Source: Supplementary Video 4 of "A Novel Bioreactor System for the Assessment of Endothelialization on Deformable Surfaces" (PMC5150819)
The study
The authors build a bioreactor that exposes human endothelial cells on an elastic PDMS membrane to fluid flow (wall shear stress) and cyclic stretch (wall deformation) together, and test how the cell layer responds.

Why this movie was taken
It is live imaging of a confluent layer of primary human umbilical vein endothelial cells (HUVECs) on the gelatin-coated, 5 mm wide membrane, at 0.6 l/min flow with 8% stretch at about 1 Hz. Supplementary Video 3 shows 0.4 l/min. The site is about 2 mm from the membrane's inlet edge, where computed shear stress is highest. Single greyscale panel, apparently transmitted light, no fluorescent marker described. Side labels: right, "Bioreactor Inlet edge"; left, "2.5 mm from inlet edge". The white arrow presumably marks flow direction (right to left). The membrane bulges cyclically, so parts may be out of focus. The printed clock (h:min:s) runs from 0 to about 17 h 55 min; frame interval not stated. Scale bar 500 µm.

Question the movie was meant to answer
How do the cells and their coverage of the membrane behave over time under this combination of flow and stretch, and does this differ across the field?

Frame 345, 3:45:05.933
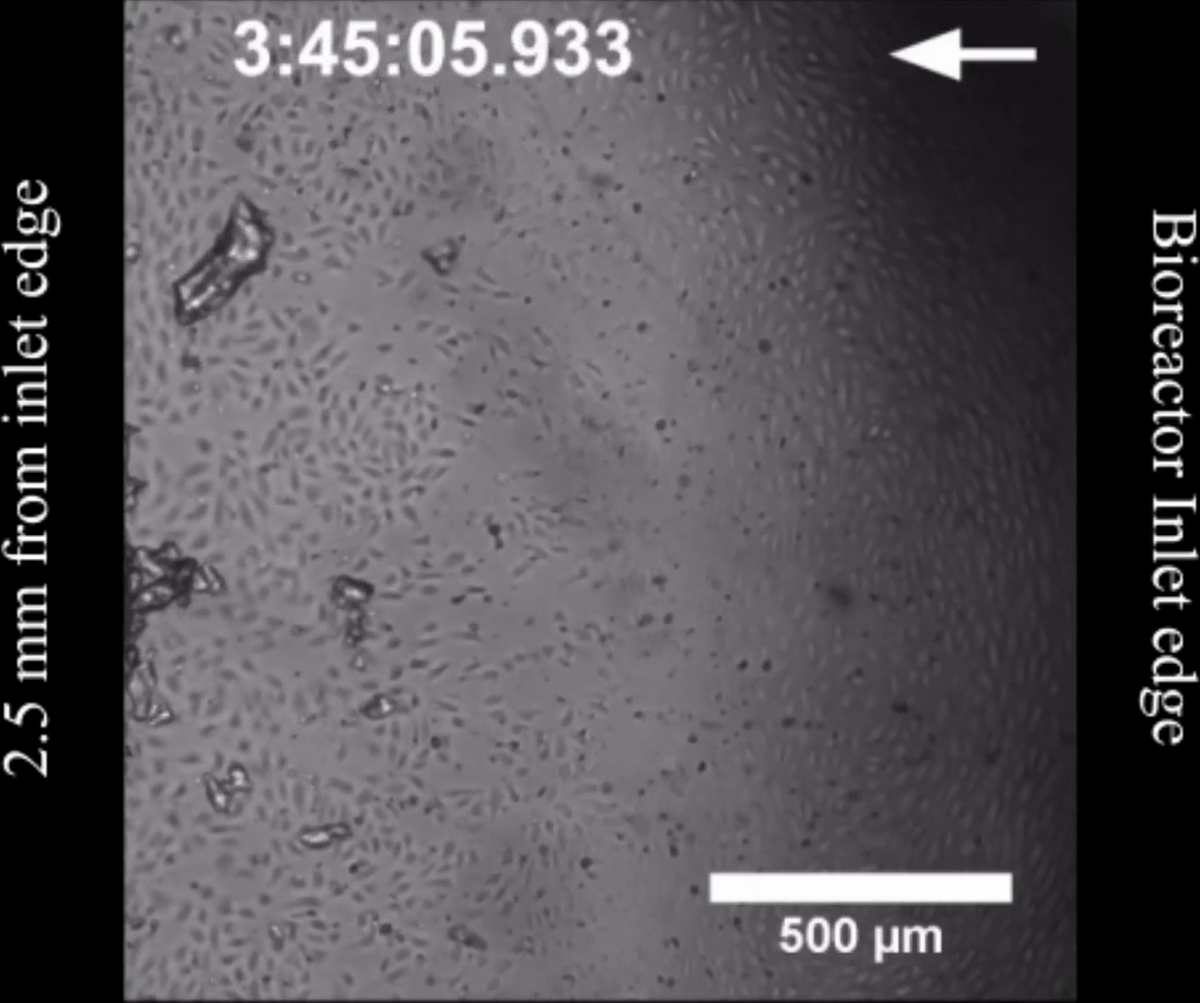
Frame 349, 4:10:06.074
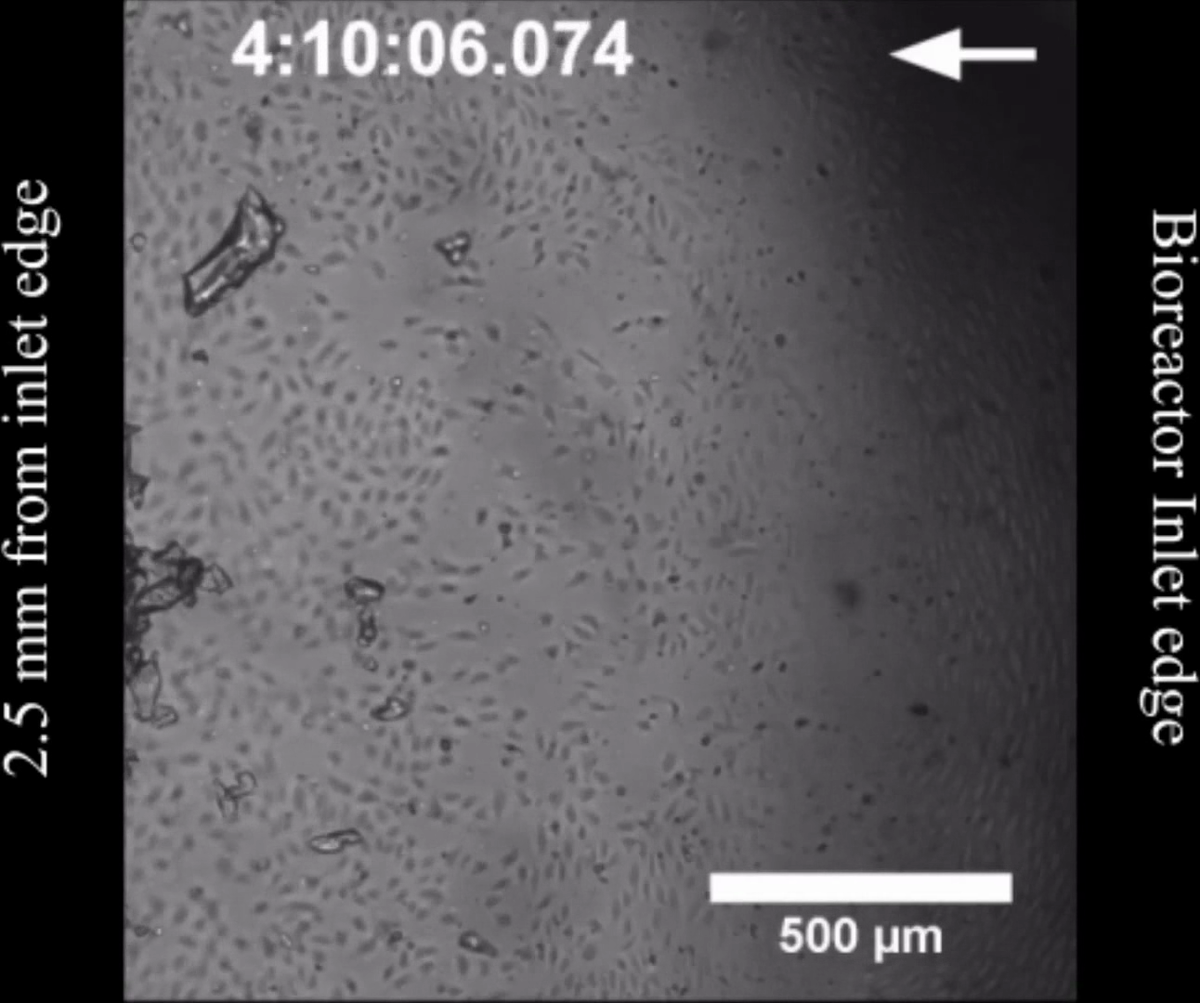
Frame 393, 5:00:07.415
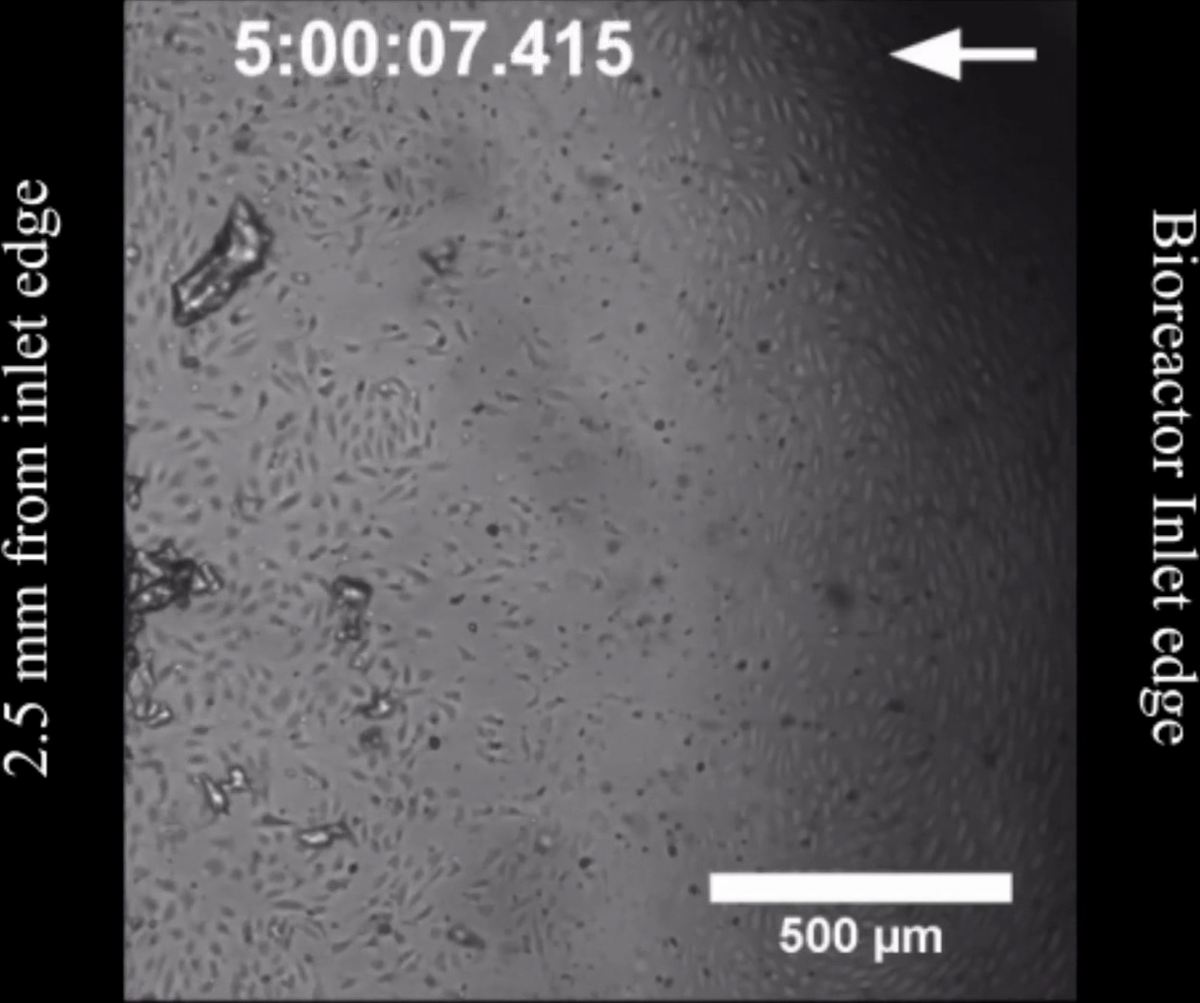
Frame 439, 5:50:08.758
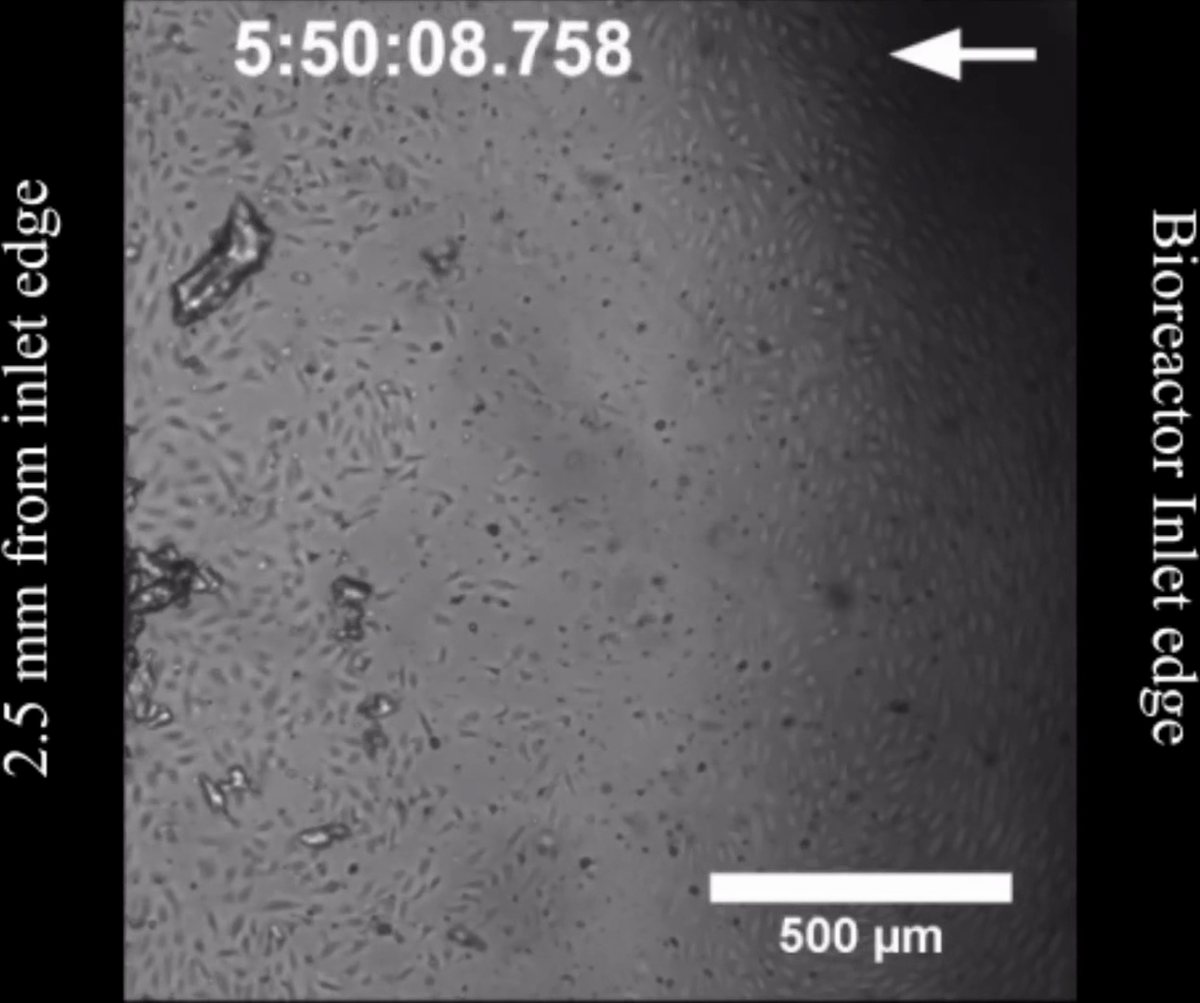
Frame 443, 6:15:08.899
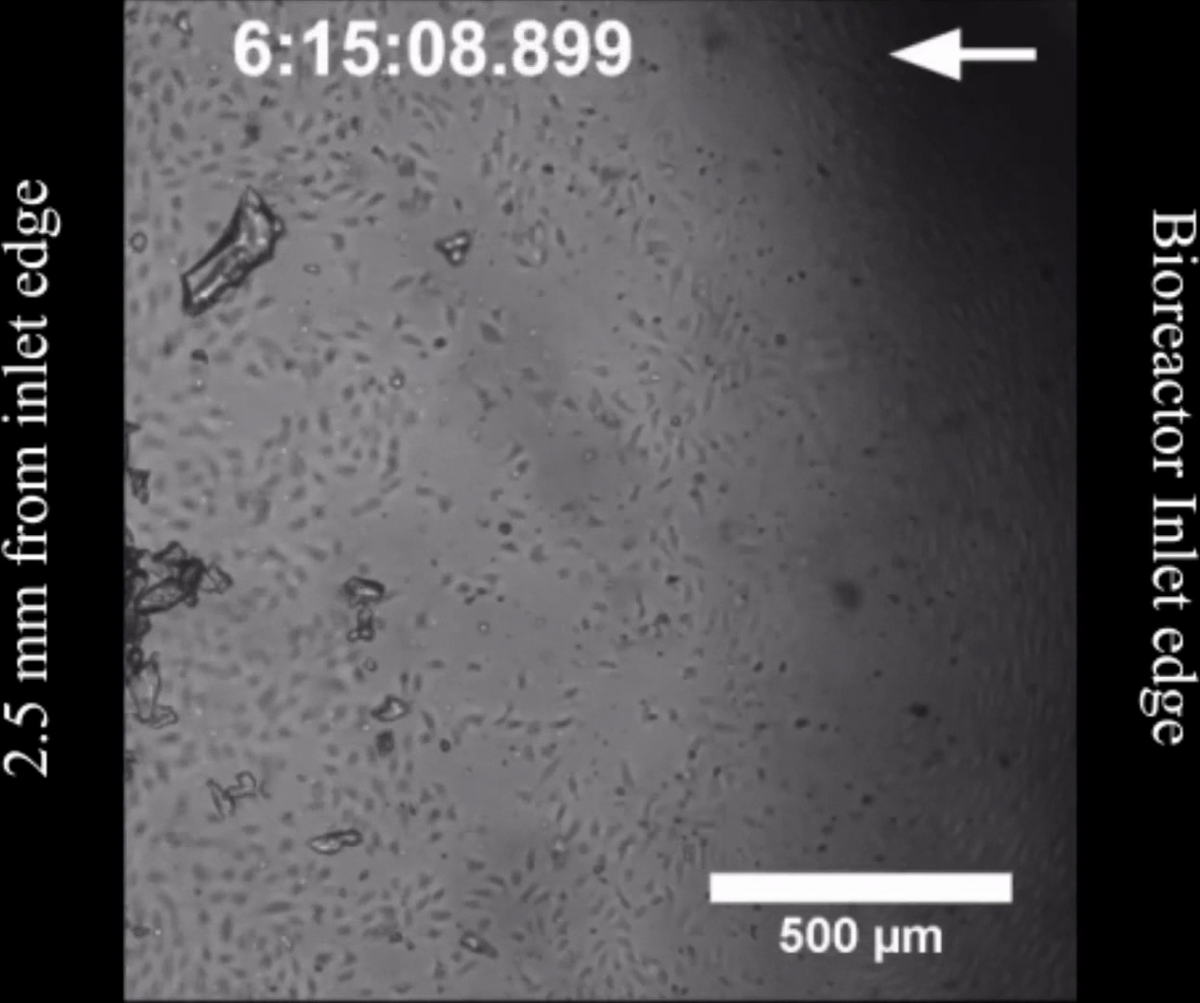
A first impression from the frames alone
A surviving cell island transiently forms a straight, sharply outlined rim, rounds inward and then loosens. Between about 3 h 45 min and 5 h the island margin sharpens, with cells lying parallel to it, then curves around a smaller group. From 5 h 25 min the rim breaks up. The shape persists through each burst, so focus alone does not explain it. Inference: tension along a free edge, perhaps a supracellular actomyosin cable, gathers the cells and then fails, unlike a normal wound edge that advances. Partial delamination of the rim is an alternative.

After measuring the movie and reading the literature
Cell patch edge: sideways cells, focus and loss
One patch of blood-vessel cells under strong flow seemed to pull its edge straight, but its cells had already turned sideways to the flow before the edge appeared, cells were then lost rather than gathered, and much of the apparent sharpening follows focus.

What could not be tested comes first: this transmitted-light movie has no actin, myosin, junction, recoil or z information, cells were not tracked between bursts, and there is one island.

Under strong flow and cyclic stretch this HUVEC layer clears on the inlet side. The first reader picked one persisting patch whose inlet-facing margin seemed to straighten, round inward and loosen, and suggested a contractile cable. The shape is there in 2 of 11 bursts: straight at 4:35, rounded at its top corner at 5:00. Each burst is under half a second, 25 min apart, so persistence within a burst does not exclude focus.

Focus matters. Both bursts lie wholly in the better-focused stretch phase, and rim contrast tracks debris sharpness in 4 of 4 bursts tested. Divided by debris sharpness, rim contrast shows no clear peak (about 1.9-2.0 from 2:30 to 5:50, except 1.66 at 5:25), then collapses as the region empties. Against this, the rim/core ratio rises from 0.98 to about 1.2 between 2:30 and 4:35, so a modest rim effect remains possible.

The parallel cells do not require a cable. The island's cells were already largely perpendicular to flow at 2:30-2:55 (S 0.49 and 0.75), before the straight margin. The rim was less ordered than the core in 5 of 7 testable bursts, including 4:35 and 5:00, and slightly more in 2 of 7; only 2-5 rim objects were available, so this is weak. An inlet-facing edge of such a patch would run parallel to its cells by geometry (inference). 

Cells were not clearly gathered: objects in a fixed box fell from 22 to 12 between 3:45 and 6:40, and a small dip in spacing at 4:35 has overlapping intervals. That dip, and elongation at the same time, do favour the first reader but coincide with the change of focus.

One measurement limits my own account. Most of the field did not turn perpendicular: 7 of 61 windows exceeded S 0.4 at 4:35, with the island near the top. I therefore claim prior ordering for this island only; why it ordered and outlasted its neighbours is open.

The paper already reports perpendicular orientation followed by loss at high shear and plots 90-degree alignment at 0.4 l/min. Its 0.6 l/min actin image at 18 h shows a ragged edge without a visible smooth rim, too late to test the event. PMC9165505 reports the same orientation in HUVECs at 8 Pa. 

Observation partly confirmed; cable reading not supported, though not excluded. Low interest.

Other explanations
1. Tense free edge or actomyosin cable gathers the island, then fails (about 10%). For: straight then rounded margin, rim/core contrast rise, spacing dip and elongation at 4:35. Against: intervals of spacing overlap, count falls, rim less ordered than core at 4:35 and 5:00. Not tested directly. 
2. Partial lifting or rolling of the rim (about 15%). For: bright lines by the margin at 4:35-5:00, rim/core contrast rise. Against: debris-normalised rim contrast about unchanged from 2:30 to 5:00. No z data. 
3. Focus or stretch phase alone (about 5%). For: rim contrast tracks debris sharpness in 4 of 4 bursts. Against: arrangement differs among phase-matched frames 383, 389, 421, 431 and objects are lost. 
4. Local substrate or initial-density feature that both orders and holds the patch (about 10%). For: island is an outlier in the field; an immobile bright bead sits at its top corner. Against: nothing measured; untested.

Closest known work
Nearest opened: PMC5150819 (source). Same: perpendicular orientation followed by loss at high shear. Left over: that one patch is strongly ordered while most of the field is not, and briefly has a straight margin. 
PMC9165505 (opened, passages): HUVECs at 8 Pa align perpendicular to flow, with transient traction and intercellular-stress peaks. Differs: no free-edged island in the passages read. 
PMC7005002 (opened, passages): lymphatic endothelial cells align perpendicular at maximum shear over 24 h. Differs: cell type, no clearing. 
Abstract openings only: PMC13731646 migration against flow in shear gradients; PMC4309897 actomyosin closing epithelial gaps, the opposite outcome; PMC3167843 epithelial sheet retraction after contact is broken.

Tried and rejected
Automatic strip edge: too noisy (strip SD 11-43 px), so no straightness statistic is claimed. Density-profile edge: contaminated or missing before 4:35. Raw island sharpness: follows debris sharpness; replaced by a check. Second focus control, a fixed bead: varied 3.3-5.0, not used. Phase matching: impossible for 3:20, partial for 4:10. A field-wide perpendicular-alignment explanation was in my first draft and was narrowed after a check. The rim edge in a check was set by hand. Source text was opened alongside a check, so later tests were not blind to it.

